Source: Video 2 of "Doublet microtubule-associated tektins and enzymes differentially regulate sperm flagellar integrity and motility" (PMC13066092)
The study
The authors use mice each lacking one doublet microtubule-associated protein, either a tektin (TEKT1 or TEKT5, filament-forming proteins) or an enzyme (the phosphatase DUSP21 or the kinase TSSK6), and examine sperm flagella and other motile cilia.

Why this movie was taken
To examine motile cilia outside sperm. Small pieces of trachea from 2- to 4-month-old male mice were kept in medium at 37 °C and filmed by high-speed video microscopy with a 60× objective. Images are greyscale, with no colour marker described. Five panels: a, wild type (top left); b, Tekt1-/- (top middle); c, Tekt5-/- (top right); d, Dusp21-/y (bottom middle); e, Tssk6-/- (bottom right). Recorded at 200 frames per second and displayed at 25, so eight times slower than real time. No clock or scale bar.

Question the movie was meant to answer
Do tracheal cilia beat in each knockout, and how does their beating compare with wild type?

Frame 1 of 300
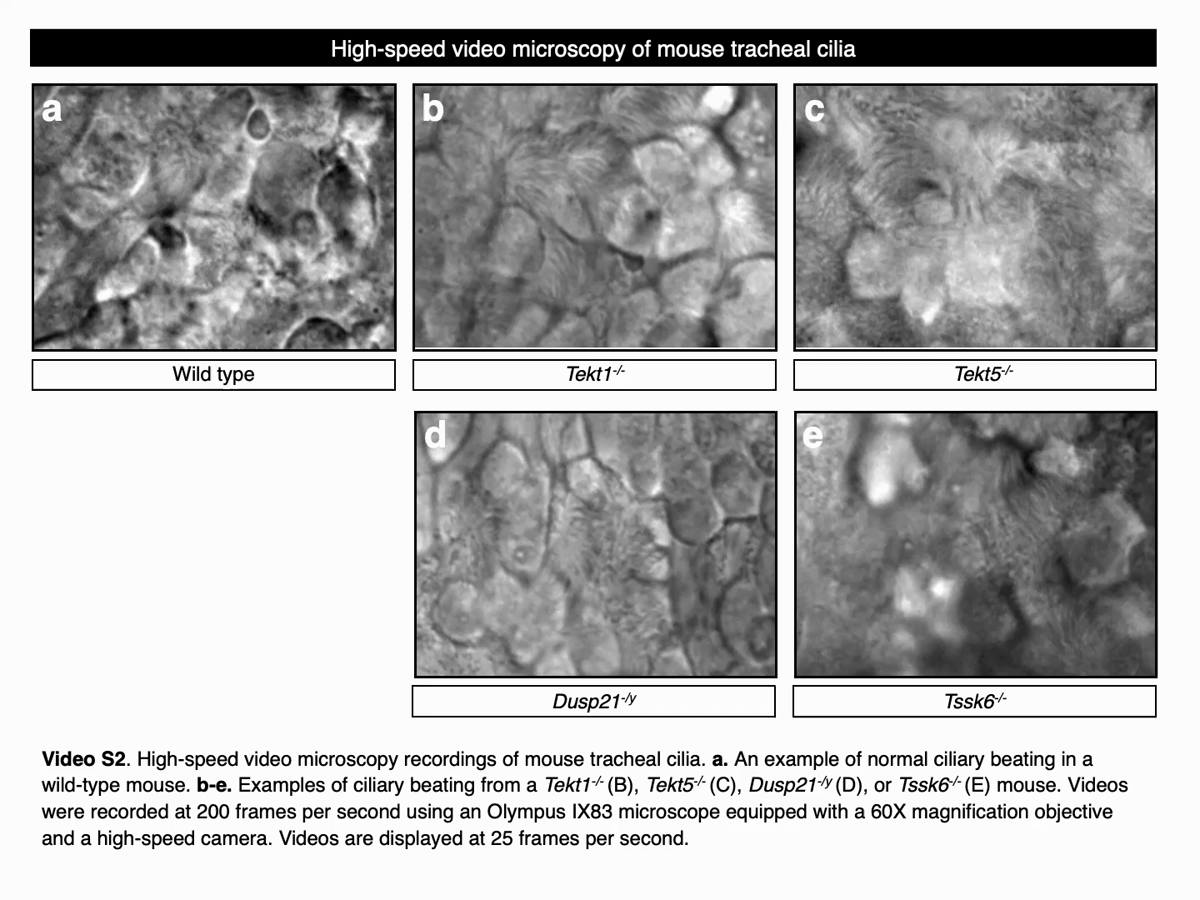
The trachea's lining is seen roughly face-on: multiciliated cells carry dense tufts of motile cilia, and among them sit smooth, domed cells without visible cilia, probably secretory (club) cells. In a healthy airway, each cilium makes a fast power stroke and a bent recovery stroke, and neighbours beat in coordination to carry mucus toward the throat. The motor is the axoneme, nine doublet microtubules around a central pair. Dyneins slide the doublets against each other, and proteins bound inside the doublets are thought to stabilise them against repeated bending.

The knockouts test whether one such protein, or a phosphatase or kinase, is needed for that beat. From other work, TEKT1 is built into tracheal doublets, whereas TEKT5 and DUSP21 were found inside sperm doublets but not tracheal ones (PMC10663601), and TSSK6 is normally confined to the testis and sperm (PMC11214309). The *Tekt1*-/- panel is therefore the most demanding test.

All four mutants have built cilia: fine, hair-like tufts fan out between the domed cells in *Tekt1*-/-, curve in shared arcs in *Tekt5*-/-, fill the gaps between cells in *Dusp21*-/y, and lie combed side by side in *Tssk6*-/-. Wild-type cilia are harder to resolve here. The shared alignment suggests organised arrays, but one instant cannot show whether any of them is beating.

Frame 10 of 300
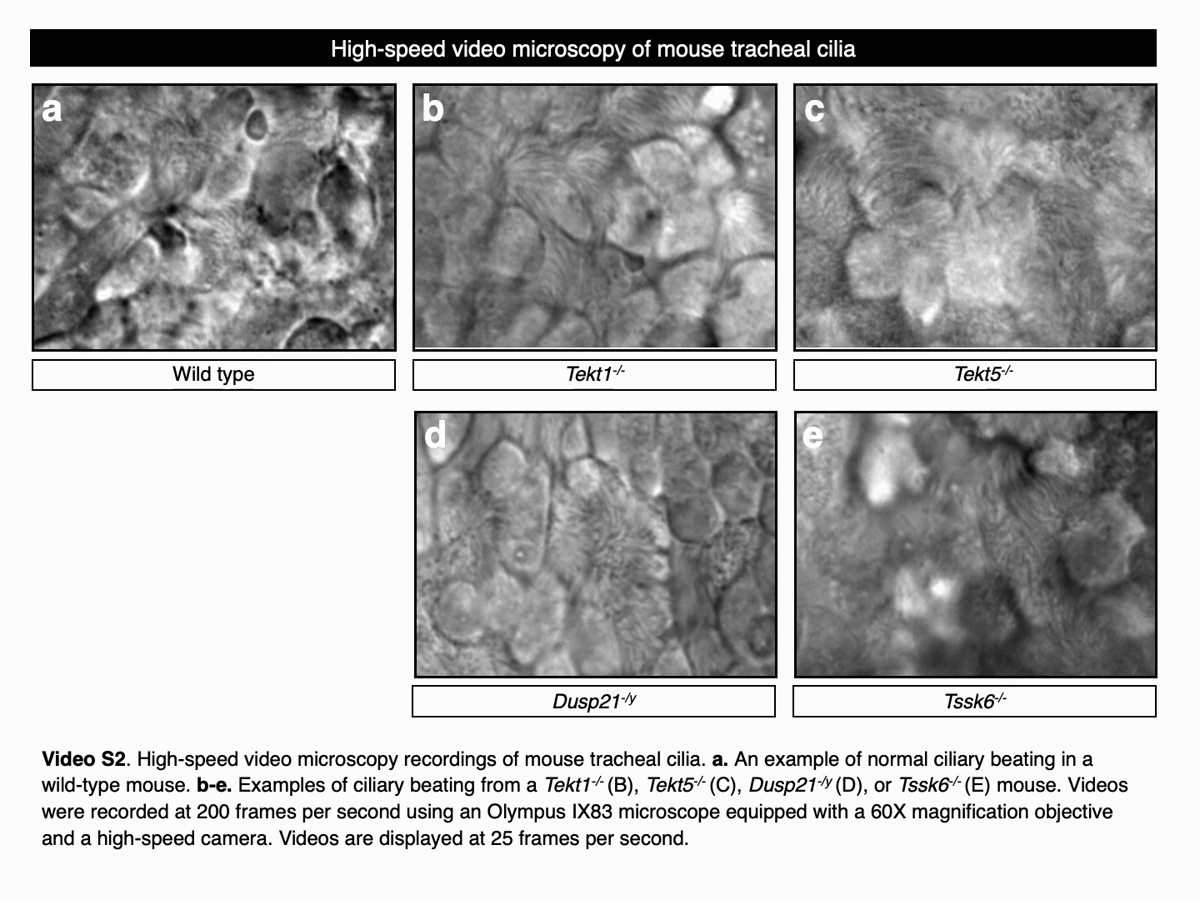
Cilia are moving in all four knockouts as well as in wild type: the tufts change shape and direction while the cell borders beneath them stay almost fixed, so the whole tissue is not simply drifting. If each frame is one camera exposure, only about 45 ms has passed, a speed that fits dynein-driven bending.

In *Tekt5*-/-, cilia over the central domed cells swing progressively into a new position, opening a dark arc beside one cell. The *Tssk6*-/- array shifts from a slanted sheaf to straighter, downward-running hairs, the *Dusp21*-/y tuft spreads into a clear fan, and the *Tekt1*-/- tufts redirect more subtly between the cells. Wild-type cilia now show as fine streaks.

Neighbouring cilia keep a shared orientation as they move, probably through fluid coupling and aligned basal bodies. At the roughly 20 Hz reported for wild-type mouse trachea (PMC12566158), this would be nearly a whole beat, yet no tuft has come back to its starting posture, so beating here may be slower. The interval is too short to compare frequency or waveform.

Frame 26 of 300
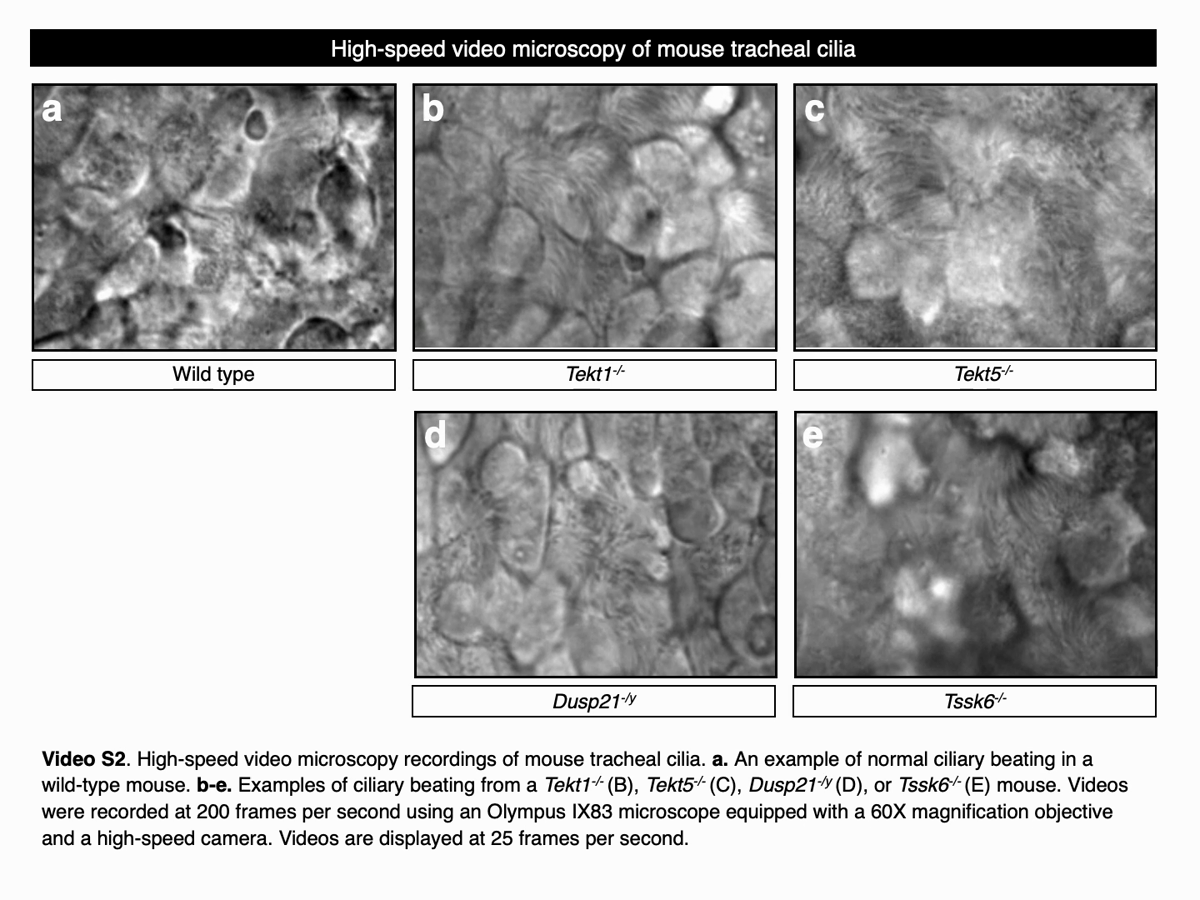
Cilia in wild type and all four knockouts keep changing posture over a further 60 ms or so (the movie repeats about one frame in five, so time runs a little slower than the frame count), while the cell borders beneath them hold still. The motion seen earlier was therefore not a single twitch. Wild type gives the clearest view of a stroke phase. On one small central patch, part of the streaked tuft gives way to a round cluster of fine dots, and a neighbouring cell turns more speckled. These cilia have probably risen from lying along the surface to pointing toward the objective, so they are seen nearly end-on, although a small focus shift could contribute.

In *Tekt5*-/-, cilia sweep across the central domed cell as parallel hairs and cover the dark arc. The *Dusp21*-/y fan loses its open, radiating shape, and the *Tssk6*-/- sheaf spreads from its dark base. *Tekt1*-/- tufts shift least obviously, but this could reflect viewing angle as much as amplitude. Dyneins can therefore still bend these axonemes without each protein; whether frequency or waveform is normal needs several complete cycles.

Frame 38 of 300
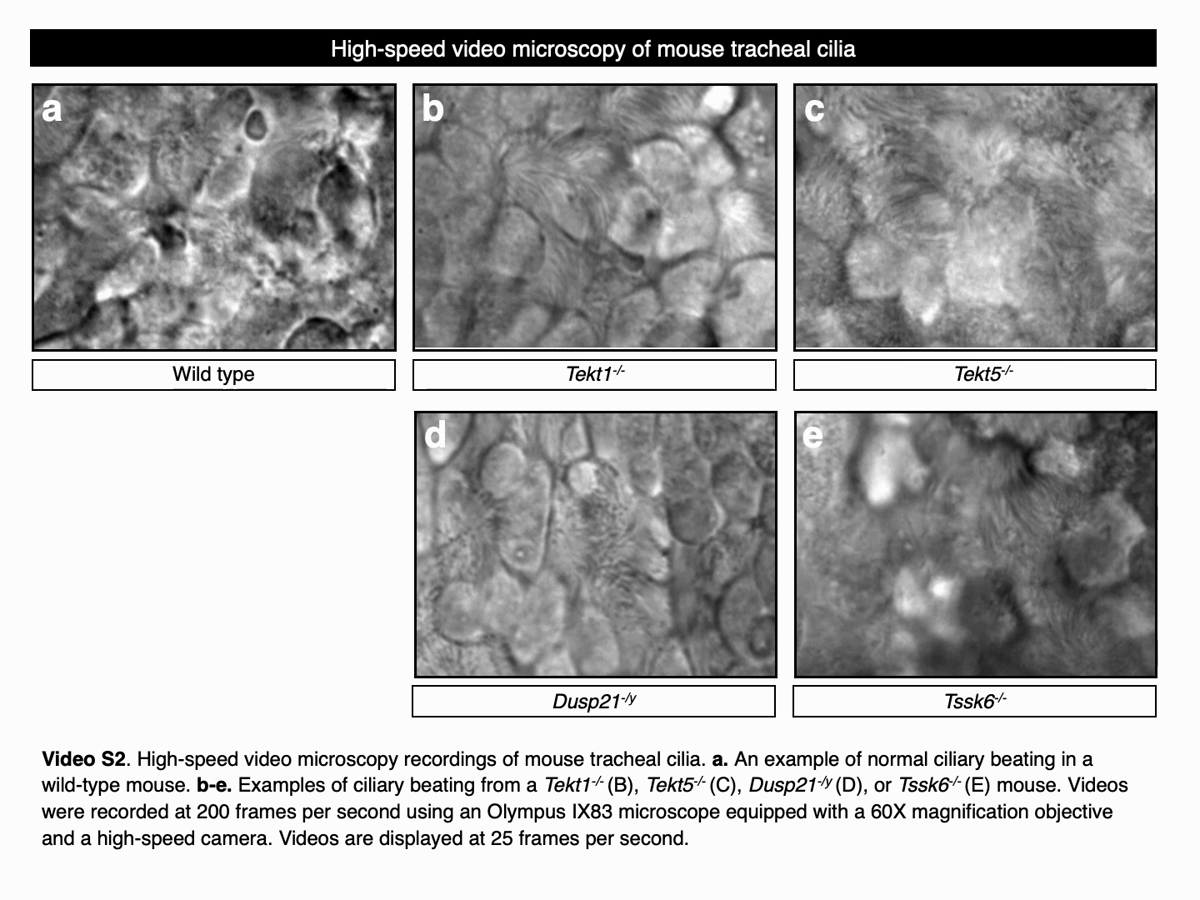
Wild-type cilia pass through the raised, end-on part of the stroke and leave it again within this roughly 55 ms. The dotted cluster on the small central patch breaks up and disappears, while the speckle on the neighbouring cell sharpens, then fades later. Because the cell outlines stay equally sharp, a stroke phase now explains the dots better than a focus shift. The offset between the two cells suggests that their cilia beat slightly out of phase, as in a metachronal wave, though two cells cannot establish one.

The *Tekt1*-/- cilia now redirect plainly, arching as long, curved hairs from the cell junction across the neighbouring surface, so their earlier subtlety was probably partly a matter of stroke phase. *Tekt5*-/- cilia splay and then uncover part of the domed cell they had swept over, *Dusp21*-/y hairs bunch into short, wavy streaks, and the *Tssk6*-/- array keeps its shared curve as it shifts. Bending therefore continues in every genotype, but the wild-type tufts have only passed through one posture and have not repeated it, so no beat can be counted.

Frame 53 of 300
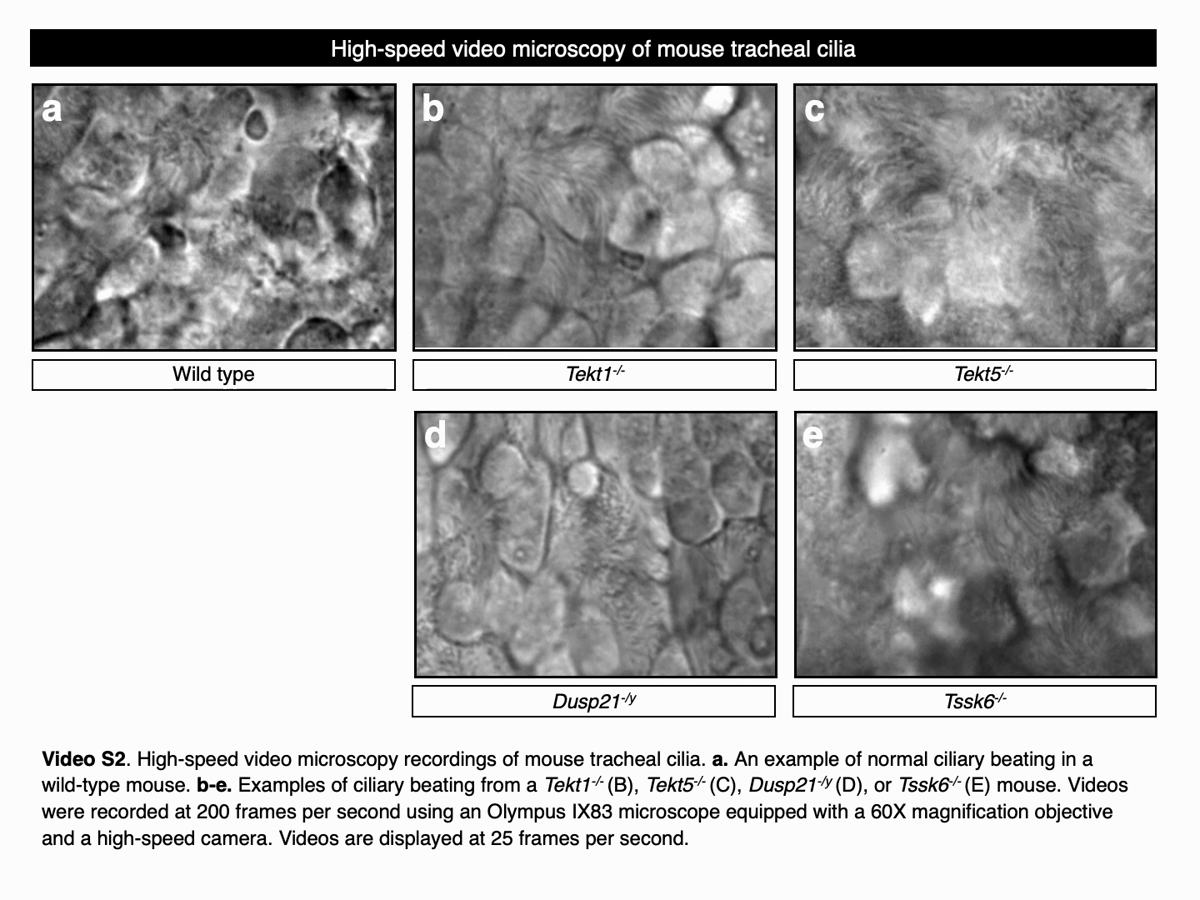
Cilia go on bending in wild type and all four knockouts over another 60 ms. In *Tekt5*-/-, a shared stroke progresses step by step: curved cilia gather into a darker bundle above the small domed cell, which stays uncovered, and a neighbouring tuft farther up draws into a sharply edged crest. That domed cell was swept over earlier and is now clear, so the bend has reversed. Reversal probably requires dynein activity to switch between opposite sides of the axoneme, and here it happens without TEKT5.

The *Tssk6*-/- sheaf resolves into darker, curved hairs and then partly softens. *Dusp21*-/y cilia clear away from the small round cell, leaving dots beside it, probably cilia seen end-on as in wild type. *Tekt1*-/- tufts redirect between the cells, while streaks reappear on a central wild-type cell.

The *Tekt5*-/- patch has reversed but has not returned to its first posture after about 220 ms, so a full cycle there is longer than that.

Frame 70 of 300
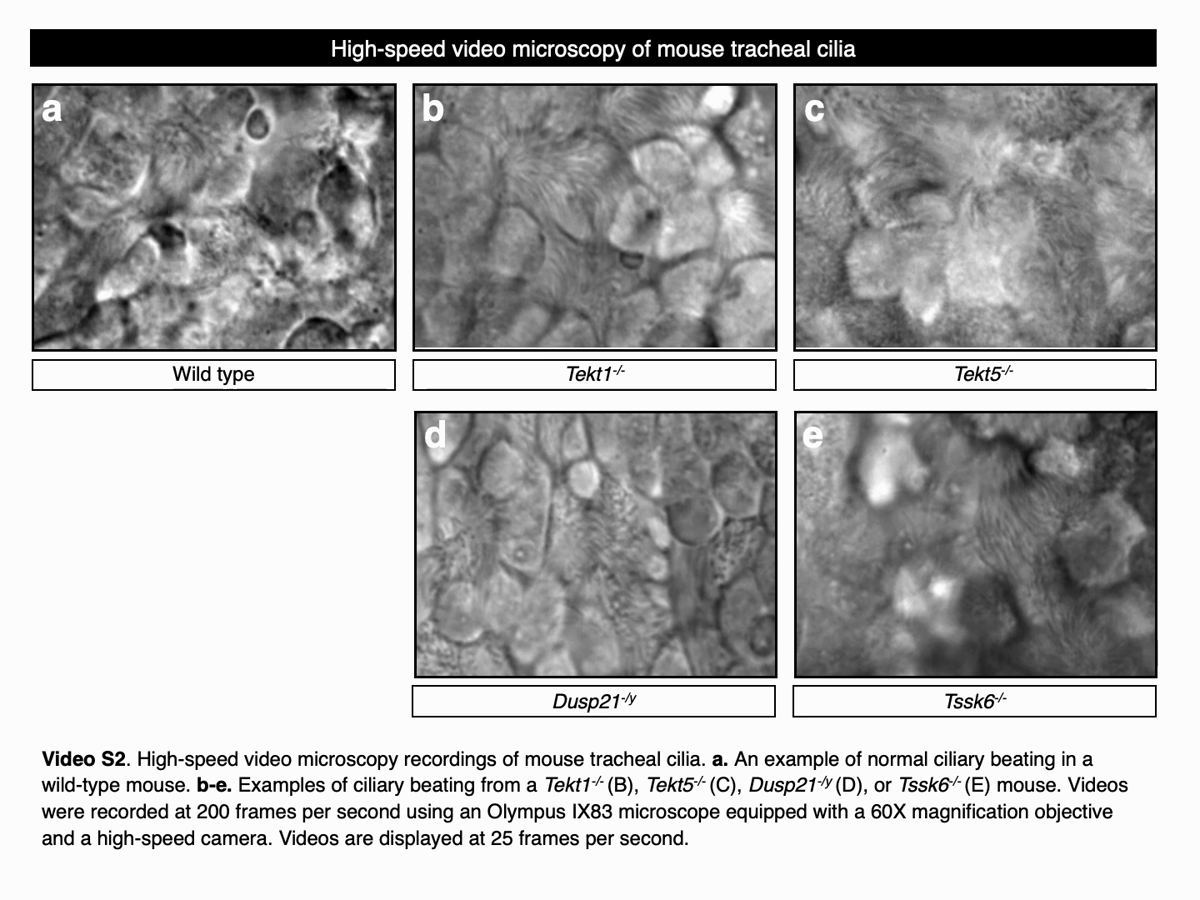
Wild-type cilia rise end-on in a patch next to the one that was dotted before: over these 65 ms, fine dots stand out on the central area where streaks had lain, while the small round cluster seen near frame 26 stays free of dots until the very end, and the tuft on the neighbouring upper cell keeps its hair-like look. The raised posture therefore appears in different patches at different moments, as expected if small groups of cilia beat out of phase. Because these dots are not the same patch returning, they do not time a beat.

The knockouts also keep changing posture. *Tssk6*-/- cilia sharpen from a soft sheaf into dark, evenly curved hairs, and *Tekt1*-/- cilia spread in clear arcs from the cell junction. In *Tekt5*-/-, the crest flattens while cilia above the small domed cells bend into a tight, dark arc. *Dusp21*-/y cilia now show as dots between round cells, probably end-on. This shared bending suggests that coordination survives in each mutant, though relative frequency stays unmeasured.

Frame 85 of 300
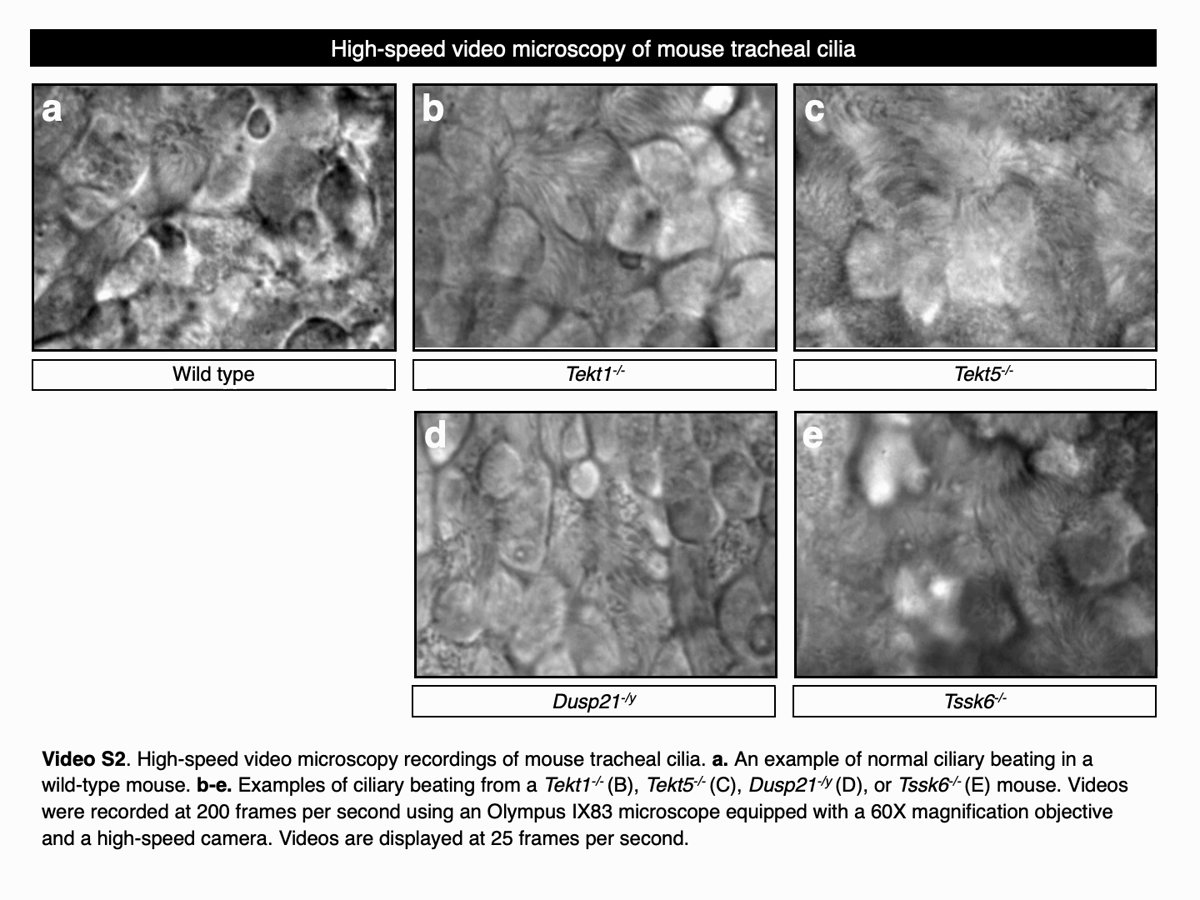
In *Tekt5*-/-, cilia appear to move through one continuous part of the beat. The tight, dark arc above the small domed cells opens progressively into nested, curved hairs, and the crest below it breaks up. Beside them, a short dark bundle gathers on the central cell, then loosens as the cell's rounded edge reappears. This gradual unbending, with no return to the starting posture in about 60 ms, could belong to the slower recovery stroke, though the power-stroke direction is unknown.

Wild-type cilia on the small round central patch come back toward end-on: a ring-like cluster of dots re-forms where dots had cleared after frame 26, roughly 200-230 ms ago. The pattern is fainter and has a brighter rim, so the cilia may be passing through vertical on the opposite stroke rather than finishing a cycle. The upper cell, by contrast, stays streaked. *Dusp21*-/y cilia show dotted patches in more gaps between cells, while the central tuft stays streaked, so neighbouring patches occupy different stroke phases. *Tssk6*-/- cilia relax into a softer, wider sweep, and *Tekt1*-/- cilia converge more sharply at the cell junction.

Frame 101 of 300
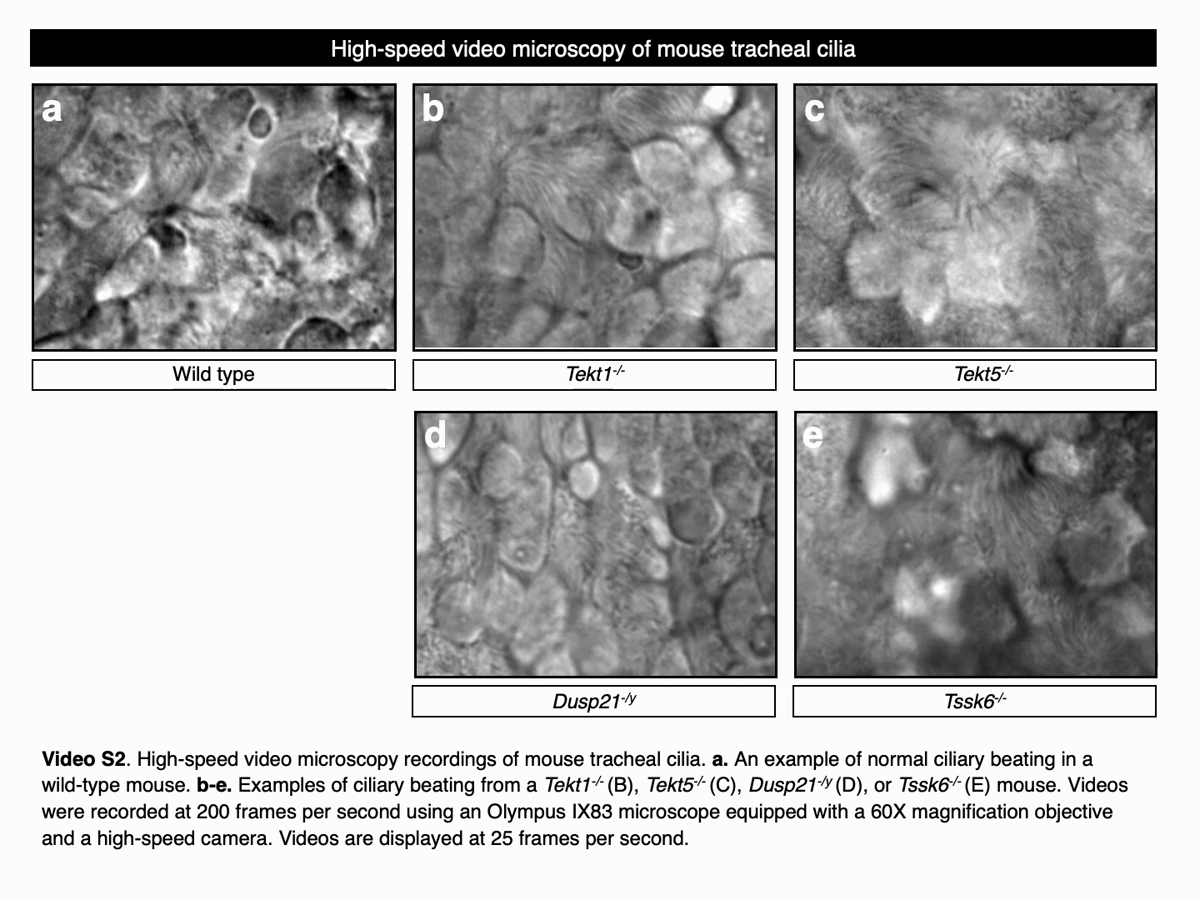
*Tekt5*-/- cilia give the clearest phase change over these 65 ms. The opened arc above the small domed cells does not keep relaxing: a compact dark focus forms by mid-interval and then changes little, while cilia on the central cell separate into thin, dark hairs. A fast gathering followed by a near-pause could mark a stroke turning point, so the earlier unbending cannot be assigned to recovery with confidence.

*Dusp21*-/y patches change separately. In the side gap, crisp dots pale and partly smear into short streaks, so these cilia have probably left the end-on posture, whereas dots in the lower gap persist and those beside the small round cell shift toward the tuft's far edge. The patches are therefore not in step.

*Tssk6*-/- cilia straighten into finer, parallel hairs in the middle of the sheaf, while the curved hairs nearest the dark base hardly move. *Tekt1*-/- cilia loosen their convergence into broad arcs, and the wild-type central cluster fades. Cilia are still bending in every genotype, but none has yet given a reliable beat count.

